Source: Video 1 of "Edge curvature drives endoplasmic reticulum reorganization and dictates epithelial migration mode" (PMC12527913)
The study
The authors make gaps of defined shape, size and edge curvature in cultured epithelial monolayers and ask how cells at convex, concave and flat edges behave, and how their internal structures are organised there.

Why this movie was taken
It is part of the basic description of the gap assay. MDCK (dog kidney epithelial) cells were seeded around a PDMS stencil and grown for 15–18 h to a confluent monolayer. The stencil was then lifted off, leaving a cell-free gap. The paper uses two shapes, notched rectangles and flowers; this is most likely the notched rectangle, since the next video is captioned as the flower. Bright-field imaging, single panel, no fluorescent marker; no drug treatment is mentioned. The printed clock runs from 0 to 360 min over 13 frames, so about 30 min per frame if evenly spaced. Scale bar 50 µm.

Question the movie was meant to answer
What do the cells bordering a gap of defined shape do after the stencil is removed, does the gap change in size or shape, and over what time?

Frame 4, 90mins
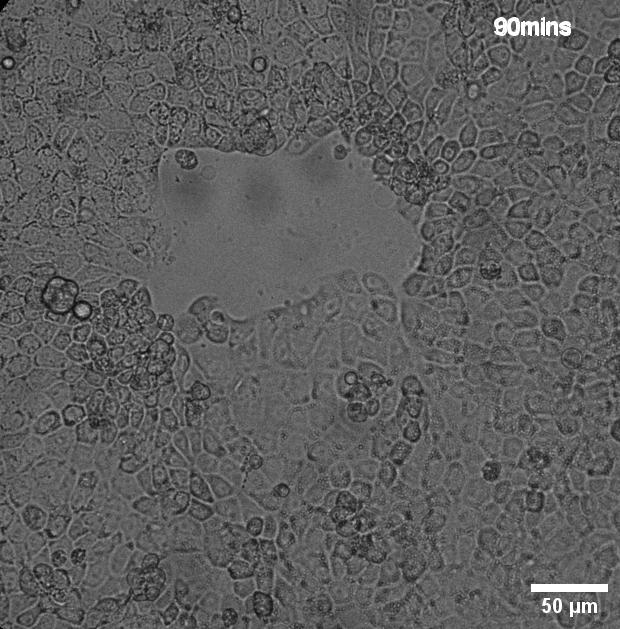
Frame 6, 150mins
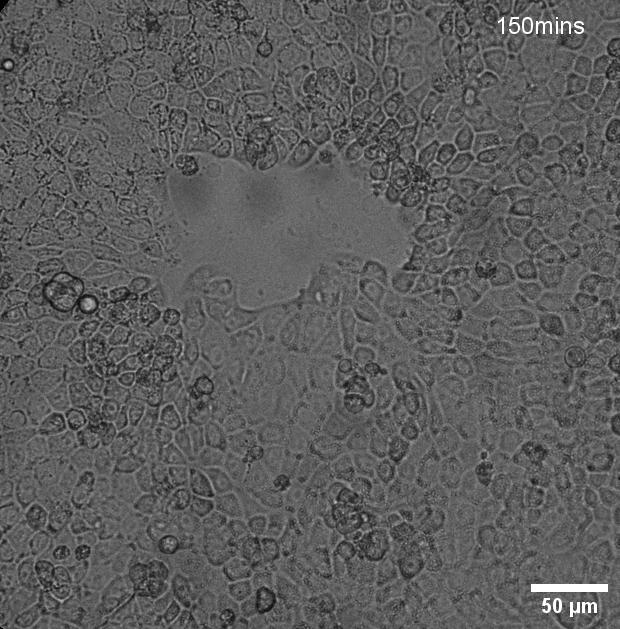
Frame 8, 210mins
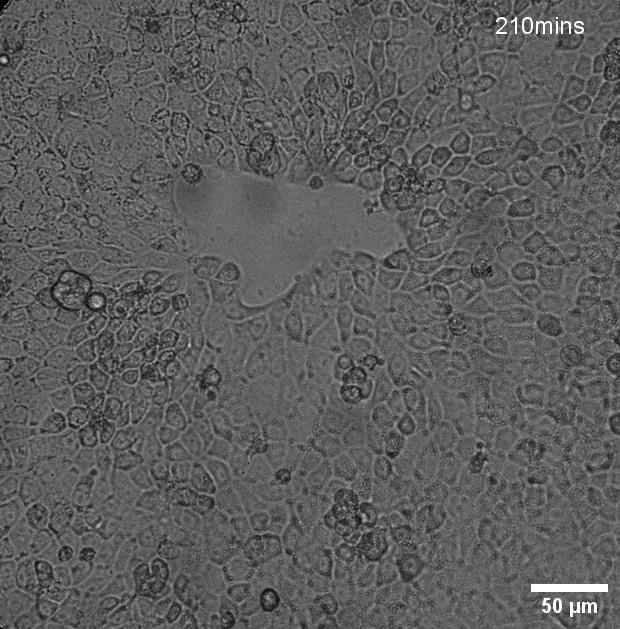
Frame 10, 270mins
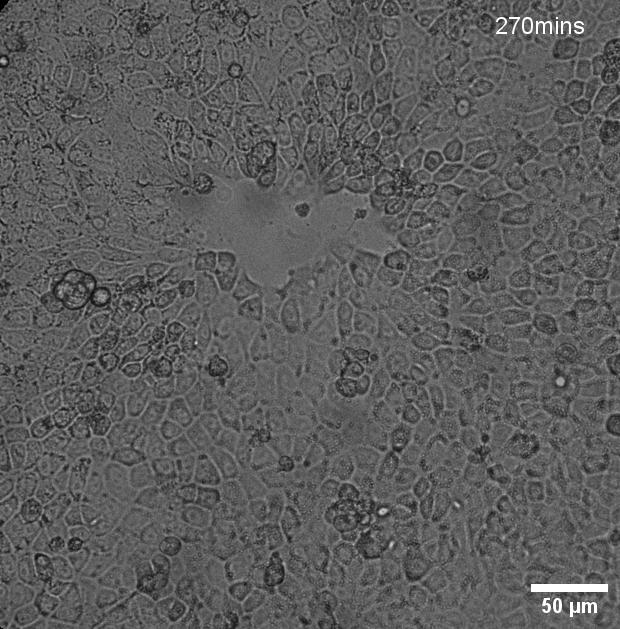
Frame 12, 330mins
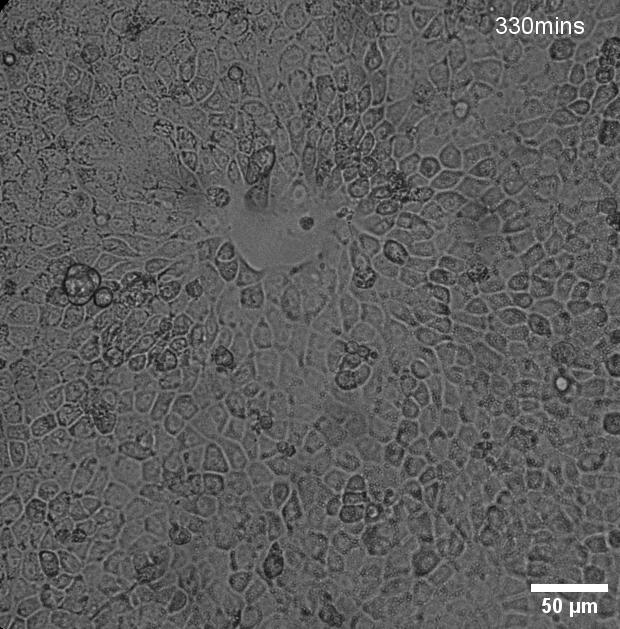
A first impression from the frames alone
The convex tongue makes its own concave arc, which lags and then catches up. Seen in frames: the tongue starts as a point. By 90 min a smooth concave arc lies between groups of advancing cells, and it deepens until about 210 min. It then advances about 10-12 µm per hour while its shoulders slow, passing through an angular V at 270 min and a shallow U by 330-360 min. Established knowledge: in other MDCK work, concave edges often carry contractile actomyosin cables and convex edges crawl. Inference: curvature is generated by differences between cells and is not only set by the stencil, so one edge might change closure mode over time. The V shape, and the wedge cell extending into it, suggest that crawling contributes to the catch-up.

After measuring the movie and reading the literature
A new dent in the edge stalls, then fills
In one closing gap in a sheet of kidney cells, a smooth inward-curved stretch of edge formed between two faster groups of cells, almost stopped for about two hours and then moved about four times faster; one hand-picked stretch in a second gap also paused and then sped up.

When this MDCK gap begins to close, its lower margin is a tongue of tissue left by the stencil's notch. The tongue's left flank, between a cluster of rounded cells and the tip cell, is smooth and almost straight for the first hour. The cluster and the tip region move ahead and the flank between them bends into a concave arc. Its curvature rises from about 0.03 per µm at 60 min to about 0.07 at 150 and 210 min. Specks on the glass do not move, so stage drift is not the cause.

The arc has two phases. From 90 to 210 min its floor advances at 2.5 µm/h while the left shoulder advances at about 13 µm/h. From 210 to 360 min the floor advances at 10.8 µm/h and the left shoulder at about 6 µm/h. The first reader was largely right, with two corrections: the arc arises on a flank, not at the point, and the 'V' at 270 min is a faint, nearly flat floor between two dark cell corners.

One arc in the flower-shaped gap, chosen by eye, moved about 2 µm between 120 and 210 min and about 33 µm over the next 150 min. So 2 of 2 arcs measured paused and then sped up. Curvature was followed in only one, and no frequency can be given.

That neighbouring cells can create curvature the stencil did not impose is supported in this gap. A change of closure mode is not: it needs actin, myosin and laser cuts, which these movies lack. The edge looks faint at 270 min but is strong again by 330 min. Cells behind the arc kept moving during the pause, suggesting the edge was held, but they did not speed up afterwards (coarse). Nor did curvature significantly predict the next step (p 0.19, n 9).

The source paper shows this movie as Extended Data Fig. 1a and, in the passages read, does not comment on the arc. It reports a concave edge sharpening over 30 min and spontaneous concave edges with actin bundles. Ravasio and colleagues described spontaneous curvature and convex regions that halt until concave neighbours draw level, which covers the late phase.

What is left is the early pause, seen while the one arc followed was most curved, although their more concave edges moved faster. It is a small lead. LifeAct and myosin imaging from 60 to 300 min in many gaps, with cuts before and after the release, would test whether a cable holds the arc.

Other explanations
1. Inherited stencil shape: the patterned lower edge is one broad convex notch and the flank began nearly straight, but the concave corner beside the notch is close by. About 0.15 as main cause.
2. Geometry only: shoulders stop because the gap runs out and the floor continues. Explains the shoulders, not the fourfold acceleration of the floor; the left-shoulder cells still moved 6.2 µm in the step when the floor first sped up. About 0.3 for the catch-up.
3. Cable-to-crawling switch. For: faint edge at 270 min, wedge cell on the left limb, and the edge speeding up without the cells behind. Against: strong edge again by 330 min. About 0.15.
4. Local obstruction or slow cells on the glass. Not excluded; a second arc shows a similar pause. About 0.15.
5. Drift, focus or tracing artefact: below 0.03 for the two-phase movement; somewhat higher for the exact curvature values, which rest on hand anchors.

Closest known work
Nearest: PMC4510701 (Ravasio 2015), opened at matched passages. MDCK stencil gaps with both curvatures; actin cables at spontaneously formed concave regions; prominent convex regions halt until concave neighbours come level. Same: emergent curvature and catch-up. Left as new: only that an emergent concave arc paused for about 2 h first (2 arcs), and was at its most curved while paused (1 arc), whereas there more concave edges move faster.
PMC10482382 (PNAS Nexus 2023), opened at matched passages: cables at concave and focal adhesions at convex MDCK fronts; later shape change is stated as not modelled.
PMC12527913, source paper, opened: curvature-dependent organisation, and concave curvature rising over 30 min.
PMC4831833, PMC6181425, PMC4309897, PMC3053312: seen in search results only, not opened.

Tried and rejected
Whole-gap texture segmentation failed, so no gap-area curve is claimed. Phase correlation on cell regions mixed cell motion with drift and gave one spurious jump; static specks were used instead. Curvature against next-step advance: Spearman -0.48, p 0.19, n 9. Contrast as a sign of a lasting mode change: only a transient dip. Faster cells behind the arc as the cause of the catch-up: not seen, 8.4 then 7.7 µm/h. A notch on the right of the flower gap also seems to lag and fill, but it was concave from frame 1 and was not measured.

